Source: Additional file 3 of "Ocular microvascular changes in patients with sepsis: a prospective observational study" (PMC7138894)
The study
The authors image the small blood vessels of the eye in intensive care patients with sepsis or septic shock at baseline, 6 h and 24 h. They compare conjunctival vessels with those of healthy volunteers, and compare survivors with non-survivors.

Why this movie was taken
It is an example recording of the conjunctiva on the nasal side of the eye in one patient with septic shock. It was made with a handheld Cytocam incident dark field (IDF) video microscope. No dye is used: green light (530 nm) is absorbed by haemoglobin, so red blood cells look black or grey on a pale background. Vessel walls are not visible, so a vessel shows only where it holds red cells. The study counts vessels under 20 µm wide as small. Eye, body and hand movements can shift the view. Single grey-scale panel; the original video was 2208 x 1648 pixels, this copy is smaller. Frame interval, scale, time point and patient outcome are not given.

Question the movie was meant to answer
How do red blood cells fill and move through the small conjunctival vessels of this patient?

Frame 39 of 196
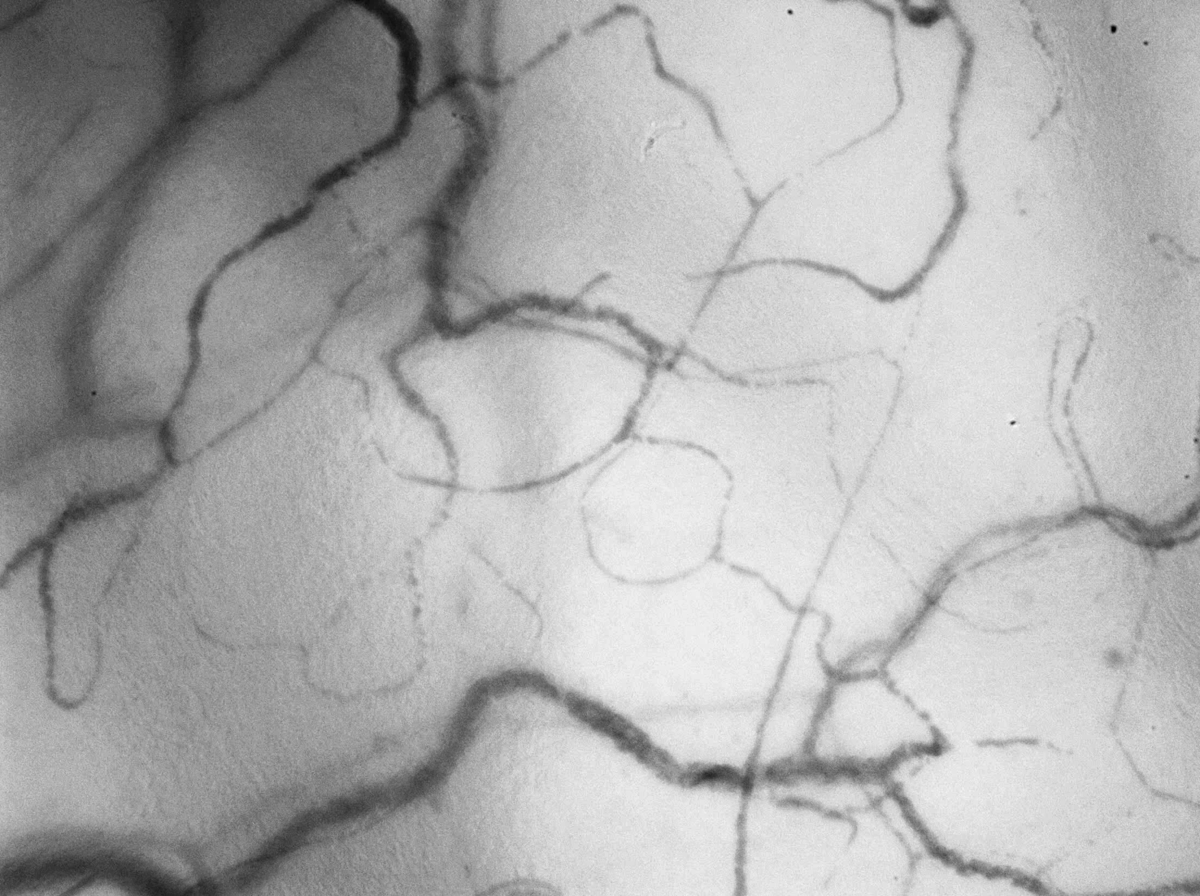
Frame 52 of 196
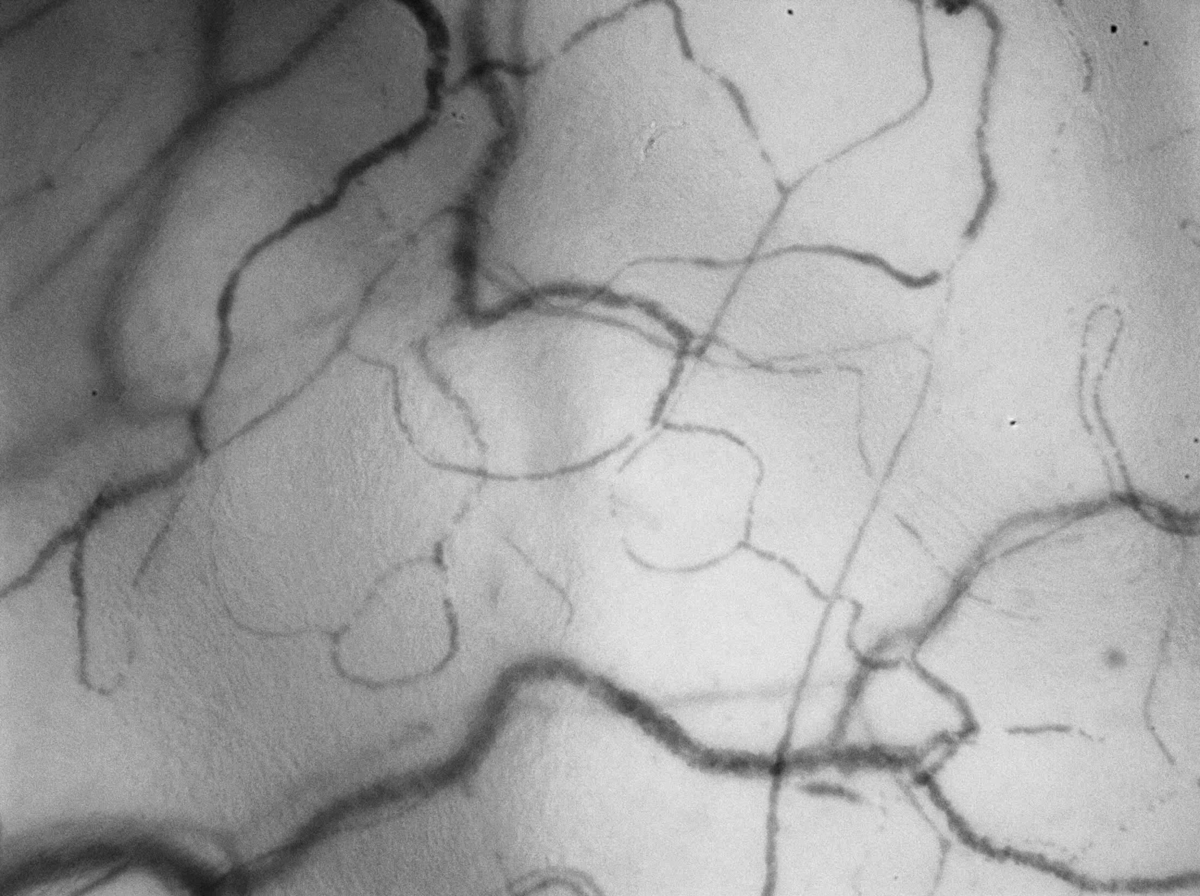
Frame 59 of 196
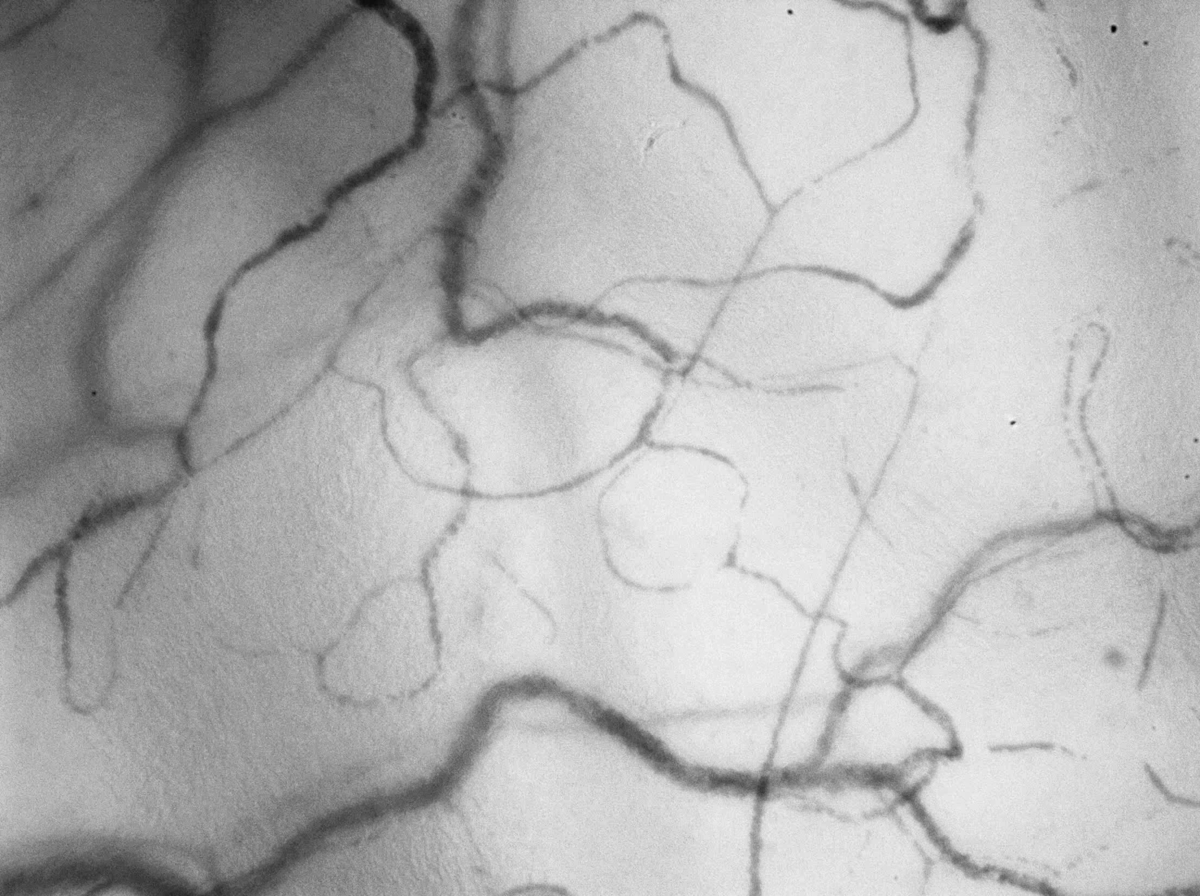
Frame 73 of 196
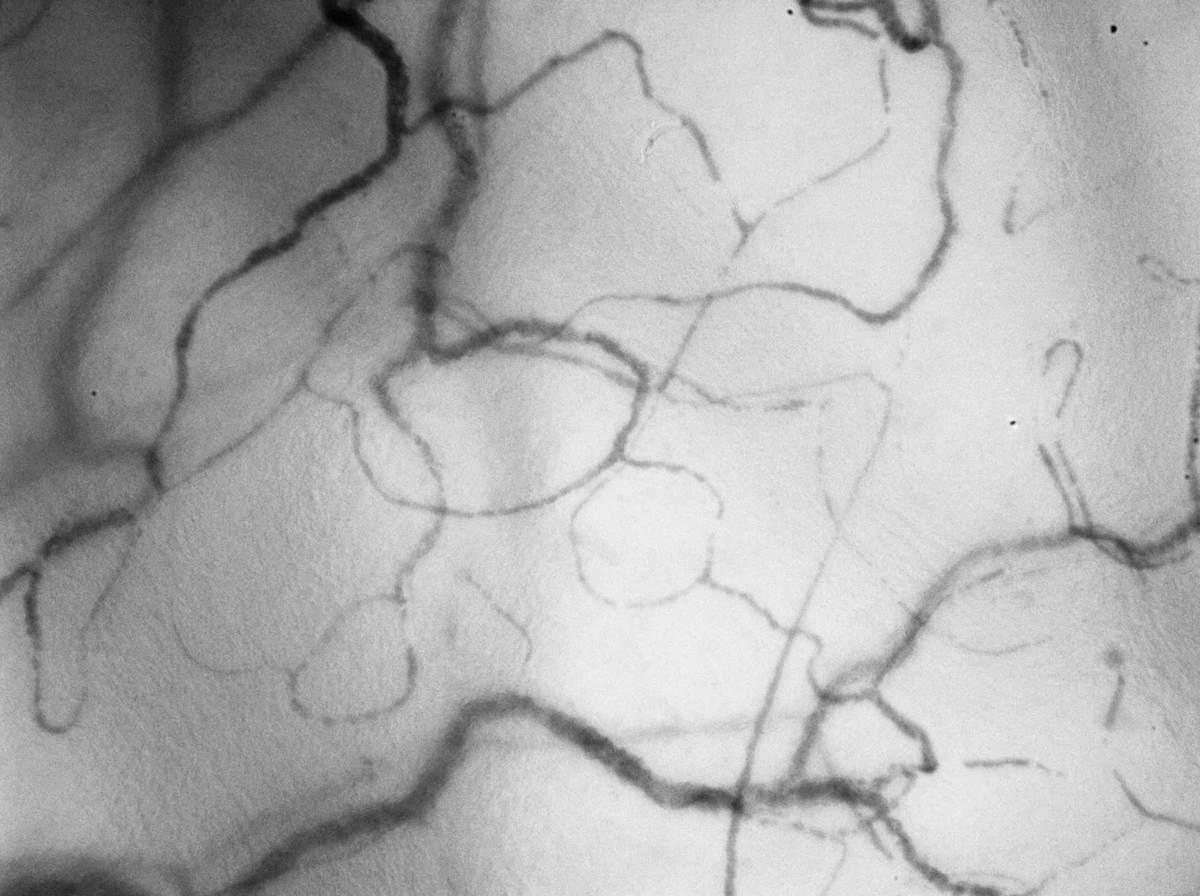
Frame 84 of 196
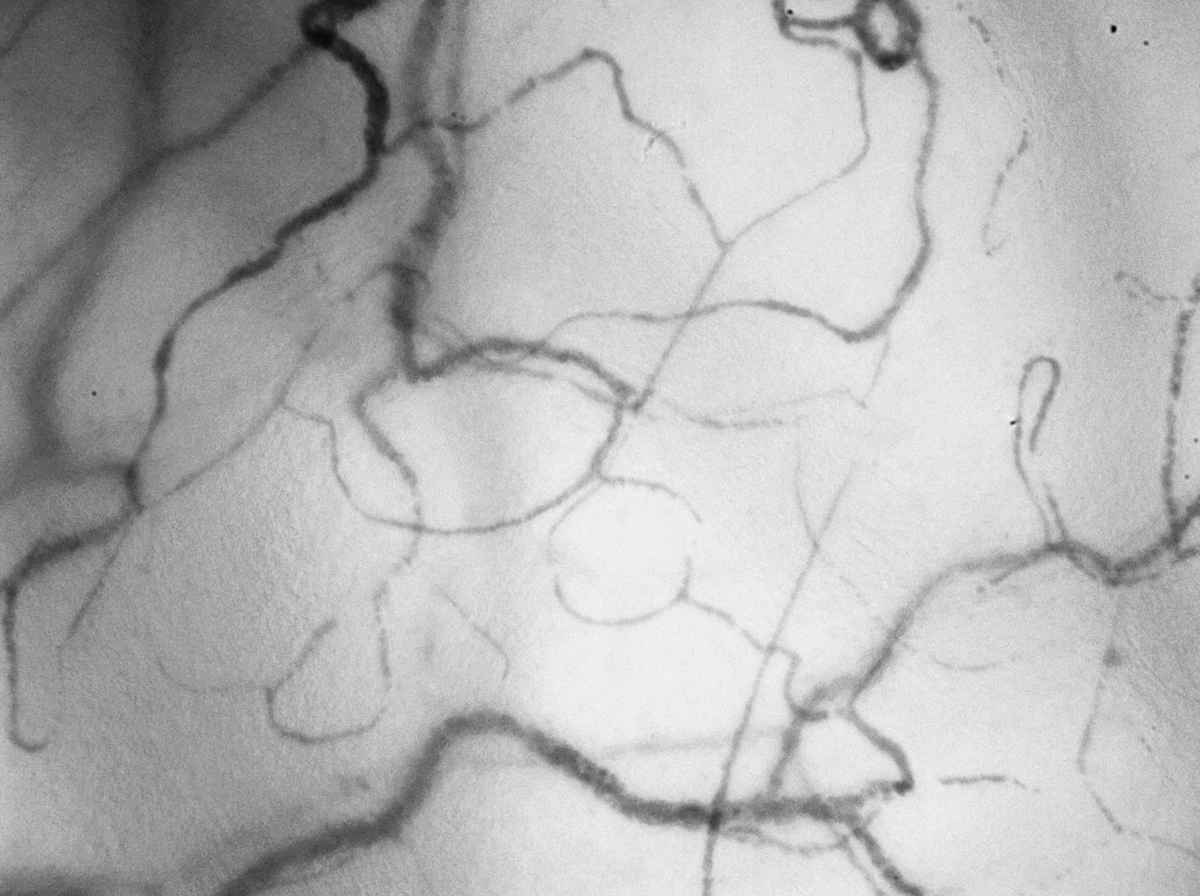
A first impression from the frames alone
The same capillary segment stalls twice, the second time staying full and motionless to the end while its parent vessel flows. Seen: the arcade pauses at about frames 31-37 with no red cells in the side-branch mouth. It then carries gaps normally (about 45-51, 101-112 and 118), and from about frame 124 it stands still, again with a clear mouth. The parent vessel, ring and lower loop keep moving, and the right limb beyond the junction runs at about half pace. Established: focal, reversible capillary stalls occur in other tissues. Inference: repetition at one site with the same clear mouth suggests a fixed susceptible point (leukocyte adhesion, mouth narrowing or near-zero pressure difference) rather than chance. The dark, stopped vessel would still count as filled in a density score.

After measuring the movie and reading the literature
An eye capillary stops twice from its mouth
In one patient with septic shock, a tiny eye vessel suddenly stopped carrying blood, restarted after about seven frames, then stopped again and stayed full of nearly motionless red cells to the end of the clip while its neighbours kept flowing; a blocked entrance would explain it, but no blocking cell was seen.

The reader saw a real event: one capillary channel stops twice, in one of three movies. What blocks it was not seen, and the tests that would show it cannot be run on this clip.

After motion correction, space-time plots show the curved side branch and arcade as one unbranched channel, carrying red cells from an oblique parent vessel to a junction, where it joins a ring's outflow and drains up the right limb.

At frame 31 flow drops from about 20 px per frame to a creep that dies away over five frames, then releases at 37-38. The clear mouth then travels downstream, so the gap the reader took as normal traffic at 45-51 is the first stall's own mouth being washed out. At frame 124 the column stops within about a frame. Later movement is at most about 6 px, close to local tissue shifts, where flow would have given over 1000. Slow paling near the mouth may mean some thinning of the column there. The ring keeps its pace and streaks continue in the parent, left limb and loop, though late speed fits in these are weak. The right limb falls to about a fifth of its speed, more than the reader judged.

The empty zone touches the parent, and the column is still while both its ends meet moving blood. This places the obstruction at the entrance and speaks against equalised pressures. A creep that fades and then lets go fits a soft plug that leaks and squeezes through. A leukocyte is the likeliest body, but averaged frames show none. Red-cell gaps in the parent preceded both onsets, yet most of nine flagged gap frames passed harmlessly.

The idea of a single weak site is also open. A second capillary pauses at about 80-85 and 121-147, with its clear mouth ending at about the same point, although its correlations are mixed. Its second onset is three frames from the arcade's and coincides with larger eye steps, so a shared mechanical or pressure trigger remains possible.

The other septic clip has a slow vessel but not this signature; the healthy clip registers too poorly for a firm negative. The paper scores stopped and intermittent flow in bulk; its two figures and Additional file 4 do not show this event. Stopping and restarting capillaries beside flowing ones are established in sepsis. This is a clean human example of a known kind, with an inferred entrance plug of unknown identity.

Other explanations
1. Near-zero pressure difference between mouth and junction (about 13%). For: arcade flow slows from about 20 to 14-16 px/frame before stall 2. Against: one-frame onset, no sloshing, and the right limb still drains from the junction.
2. Active narrowing of the mouth (about 8%). For: recurrent, reversible, local. Against: stop in about a frame and release in two are too abrupt for smooth muscle (established knowledge; frame interval not stated).
3. Probe pressure or eye motion (about 7%). For: the right capillary pauses at 121 and the arcade at 124, during eye steps of 6.5-9.9 px at frames 120-123, at or above the 90th percentile of 9.7 for several; the authors mention pressure artefact. Against: vessels between them keep flowing, releases differ (147 versus never), and stall 1 began with smaller motion (1-5 px). A shared trigger for the second onset is not excluded.
4. Fibrin or platelet microthrombus at the mouth: a form of plug, possible for stall 2, less easy for a seven-frame stall.
5. Defocus or contrast loss: rejected, since fixed red-cell texture stays sharp.

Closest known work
Nearest, opened: PMC3224481, a review. Sepsis increases stopped- and intermittent-flow capillaries close to well-perfused ones, a capillary stopped now may flow minutes later, and white-cell and platelet adhesion occurs in capillaries. Same phenomenon and candidate cause. Left as new: the frame-by-frame course of one human conjunctival capillary stopping, creeping, restarting and stopping again from its mouth.
PMC9493019 (opened): IDF with space-time diagrams separating leukocytes from plasma gaps in a child's sublingual vessels. Same device and method; rolling cells, not entrance plugs.
PMC4512989 (opened): Cytocam field 1.55 x 1.16 mm, which would make the channel about 0.5 mm if uncropped (inference).
PMC8962364, PMC8754422, PMC11249390, PMC12340613 (openings only, not opened): transient brain capillary stalls, some tied to leukocytes, one in systemic inflammation; different tissue, mostly mouse.

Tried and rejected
Duplicate or spliced frames and focus loss. Left ring limb as an outlet of the arcade: its gaps coincide twice with arcade gaps, but zooms show it running alongside, and moving streaks continue in it during stall 2. Direct view of a cell at the mouth: none found. General fall in flow: ring, left limb and loop do not stop. Automated late zero speeds in the left limb and left ring are judged fits to fixed structure because streaks are visible in the plots, but those fits are weak. Tissue shift as the sole cause of paling at 148 and 168: only partly supported.

